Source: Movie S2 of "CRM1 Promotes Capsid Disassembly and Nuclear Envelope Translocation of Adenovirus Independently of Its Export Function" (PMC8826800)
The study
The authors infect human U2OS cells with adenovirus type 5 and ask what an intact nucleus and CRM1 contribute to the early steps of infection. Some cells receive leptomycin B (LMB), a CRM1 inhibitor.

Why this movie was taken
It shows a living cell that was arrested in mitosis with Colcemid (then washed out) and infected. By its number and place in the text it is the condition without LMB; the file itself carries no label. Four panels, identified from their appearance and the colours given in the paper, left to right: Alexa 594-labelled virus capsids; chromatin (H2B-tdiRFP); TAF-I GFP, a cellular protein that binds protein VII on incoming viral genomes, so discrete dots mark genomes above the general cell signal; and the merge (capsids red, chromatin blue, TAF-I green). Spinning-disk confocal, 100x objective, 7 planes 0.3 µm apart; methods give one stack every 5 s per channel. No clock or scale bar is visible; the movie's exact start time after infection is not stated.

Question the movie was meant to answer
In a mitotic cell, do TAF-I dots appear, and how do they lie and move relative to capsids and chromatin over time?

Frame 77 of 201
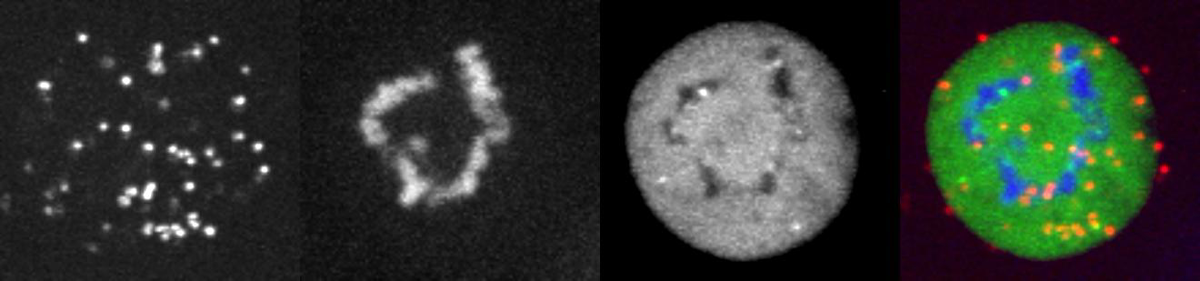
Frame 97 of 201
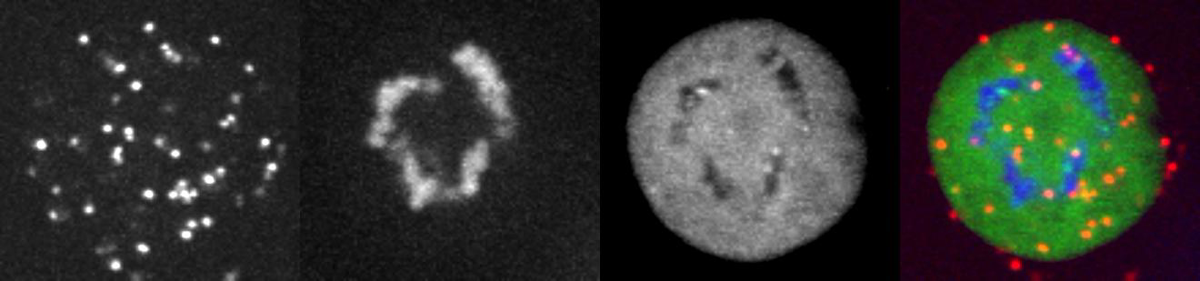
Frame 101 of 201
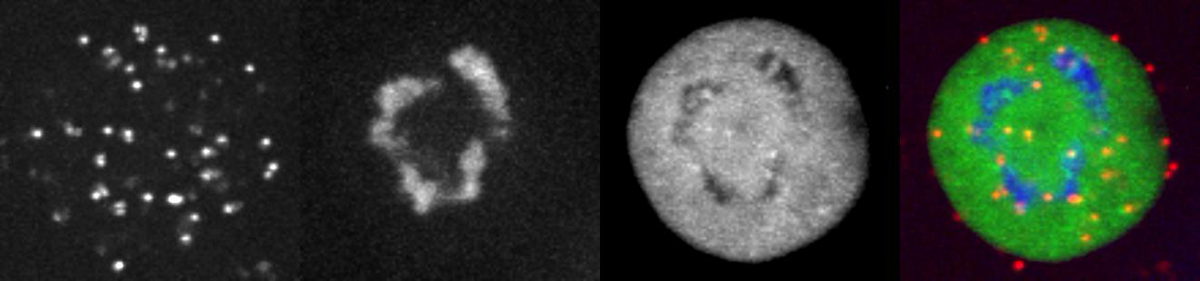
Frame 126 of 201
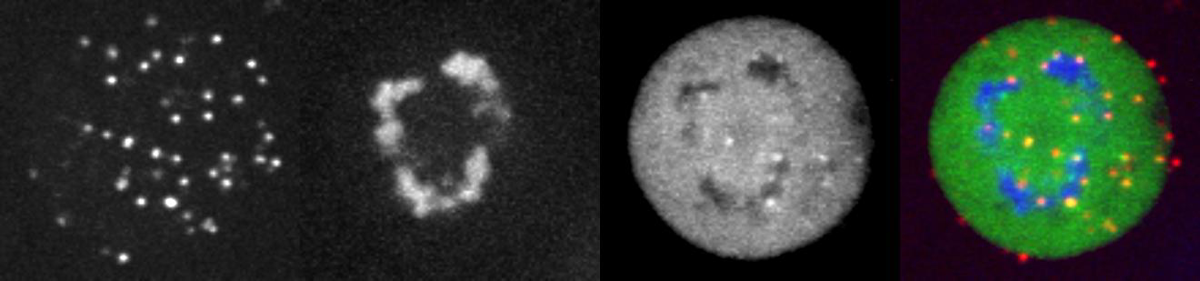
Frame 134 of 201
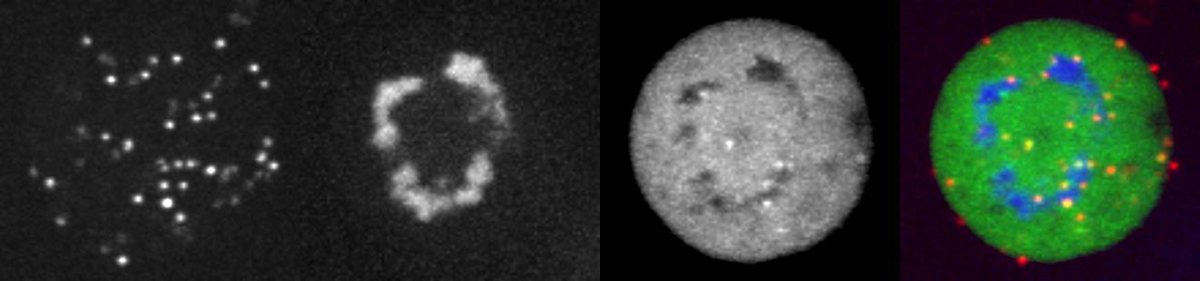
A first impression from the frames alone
TAF-I accumulates over minutes on capsids that had already stopped moving. Seen in frames, with measurements from the notes: TAF-I rises from cell level to a clear dot over about frames 85-120 on one capsid that was already still, while its capsid signal does not rise; the double capsid spot gains a dot later. Established: TAF-I binds protein VII once the genome is accessible. Inference: with no intact envelope, genome exposure looks like a slow process at a fixed particle rather than a sudden ejection, and arrest precedes exposure at these sites. Anchoring or a stalled motor could help open the shell, or both could simply follow time after entry.

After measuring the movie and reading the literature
Viral genome marker builds slowly on parked capsid
In one dividing cell, a protein that marks exposed adenovirus DNA built up over about five minutes on a virus particle that was already parked, but moving particles carried the marker too and many parked ones never gained it.

An adenovirus capsid in a mitotic cell has no nuclear envelope to dock on. The first reader saw the genome marker TAF-I build up on a capsid that had already stopped, and suggested that stopping precedes, and may help, opening.

Limits come first. Marker onset on a moving capsid was never caught, depth cannot be corrected in a projection, and motors were not inhibited. Clean evidence for still first, marker later rests on one capsid.

On that capsid, inside the ring and off chromatin, the build-up is real. It barely moves in frames 80-130 (largest step 3.6 px), while TAF-I climbs from 7% above background to 50-60% through intermediate values in 57-67 frames, about 5 min. A smooth rise fits far better than a step, displaced positions stay flat, and the capsid signal does not rise, though it is clipped and dips midway. A capsid at the right chromosomes rises over 2.4-2.9 min, but starts as soon as it is tracked and H2B rises with it. The double capsid has an unresolved shape. Of eight flagged rises among 46 tracks, four are slow, one was already under way and three fit as abrupt, two of these with capsid signal rising too. In the LMB movie a still capsid also rises slowly, but its capsid signal doubled at onset, so the repeat is weak.

The link to stopping is not general. Eleven mobile TAF-I tracks lie by a capsid in 86% of frames, against 8-25% with shifted times, several before the parked ones rose. Eleven of 24 slow capsids here and 37 of 59 in the LMB cell stayed negative. Marker frequency is similar across motion bins here; in the LMB cell the slowest bin is slightly favoured, and my tracker favours slow particles. Arrest is therefore not sufficient and not shown to be necessary.

Slow shell opening, or sudden opening followed by slow TAF-I loading, would give the same curve; the movie cannot choose. Dots near chromosomes need caution, because capsid-free ones are present from the start and in the uninfected cell.

The source paper already reports TAF-I dots on capsids with restricted mobility and partly liberated genomes, without need for envelope docking, and shows such a cell as stills. Panels 7F-I were available to me only as legend. I found no single-capsid trace there or in the method and ANCHOR3 passages; stepwise dismantling is known in vitro. What is left is a rise time, clean on one capsid. Unclipped 3D tracking that aligns onset to motion would decide.

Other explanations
1. Arrest promotes exposure: about 15%. For: A was still before its rise; slight slow-bin excess in S3. Against: early mobile TAF-positive capsids, many still negatives, no S2 motion dependence. A stop-then-move history of the mobile ones is not excluded.
2. Sudden exposure, then slow TAF-I binding or core loosening: not separable from slow opening; about 40% as the mechanism within the best explanation.
3. Axial movement or focus: about 10% for A; likelier for #24 and #43, whose capsid signal rose together with TAF. Against for A: capsid full before the rise. The flux dip, clipping and projection leave some room.
4. Endogenous chromatin TAF dots: unlikely for A (no H2B signal). Possible at B, C and #13: capsid-free chromatin dots are present from the first frames and in uninfected S4, one passing near B's later position.
5. Capsid replacement: about 5% for A during the rise (51/51 linked, step <=3.6 px). Possible for C (double) and S3 #4.

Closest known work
Nearest, PMC8826800 (opened): same movie; TAF-I dots on capsids, some immobile, partial liberation. Left as new: a minutes-long graded rise on one parked capsid, and mobile TAF-positive capsids before it.
PMC4557953 (opened, passages): TAF-I GFP method; confined genome dots in interphase nuclei at 3 hpi, 3-min movies. Differs: no onset on a capsid in mitosis in the passages read.
PMC6146703 (opened, passages): ANCHOR3 genomes live, chromatin anchoring in mitosis. Differs: cells entered mitosis after infection; OR3-GFP never seen on virus particles.
PMC3595926 (opened, passages): single-particle AFM, stepwise penton loss, cracking and core exposure in vitro. Differs: mechanical, no cell.
Found, not opened: PMC9342788, PMC5983873, PMC5192398. Eight searches gave no paper with the same measurement; only titles and openings were screened.

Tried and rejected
Single-step model rejected for A (dBIC 74) and B (dBIC 16), inconclusive for C (dBIC 4), and abrupt fits preferred for #24 and #43. Global focus or gain change not supported (midpoints spread, displaced control flat at A). Mobile TAF track 44 (f146-174) looked weak by eye in the montage and is not used alone. Chance overlap of mobile dots with capsids rejected by time-shift. LMB effect on rise rate not tested (one cell each). S3 dropped as a clean replicate because its best capsid brightened at TAF onset.

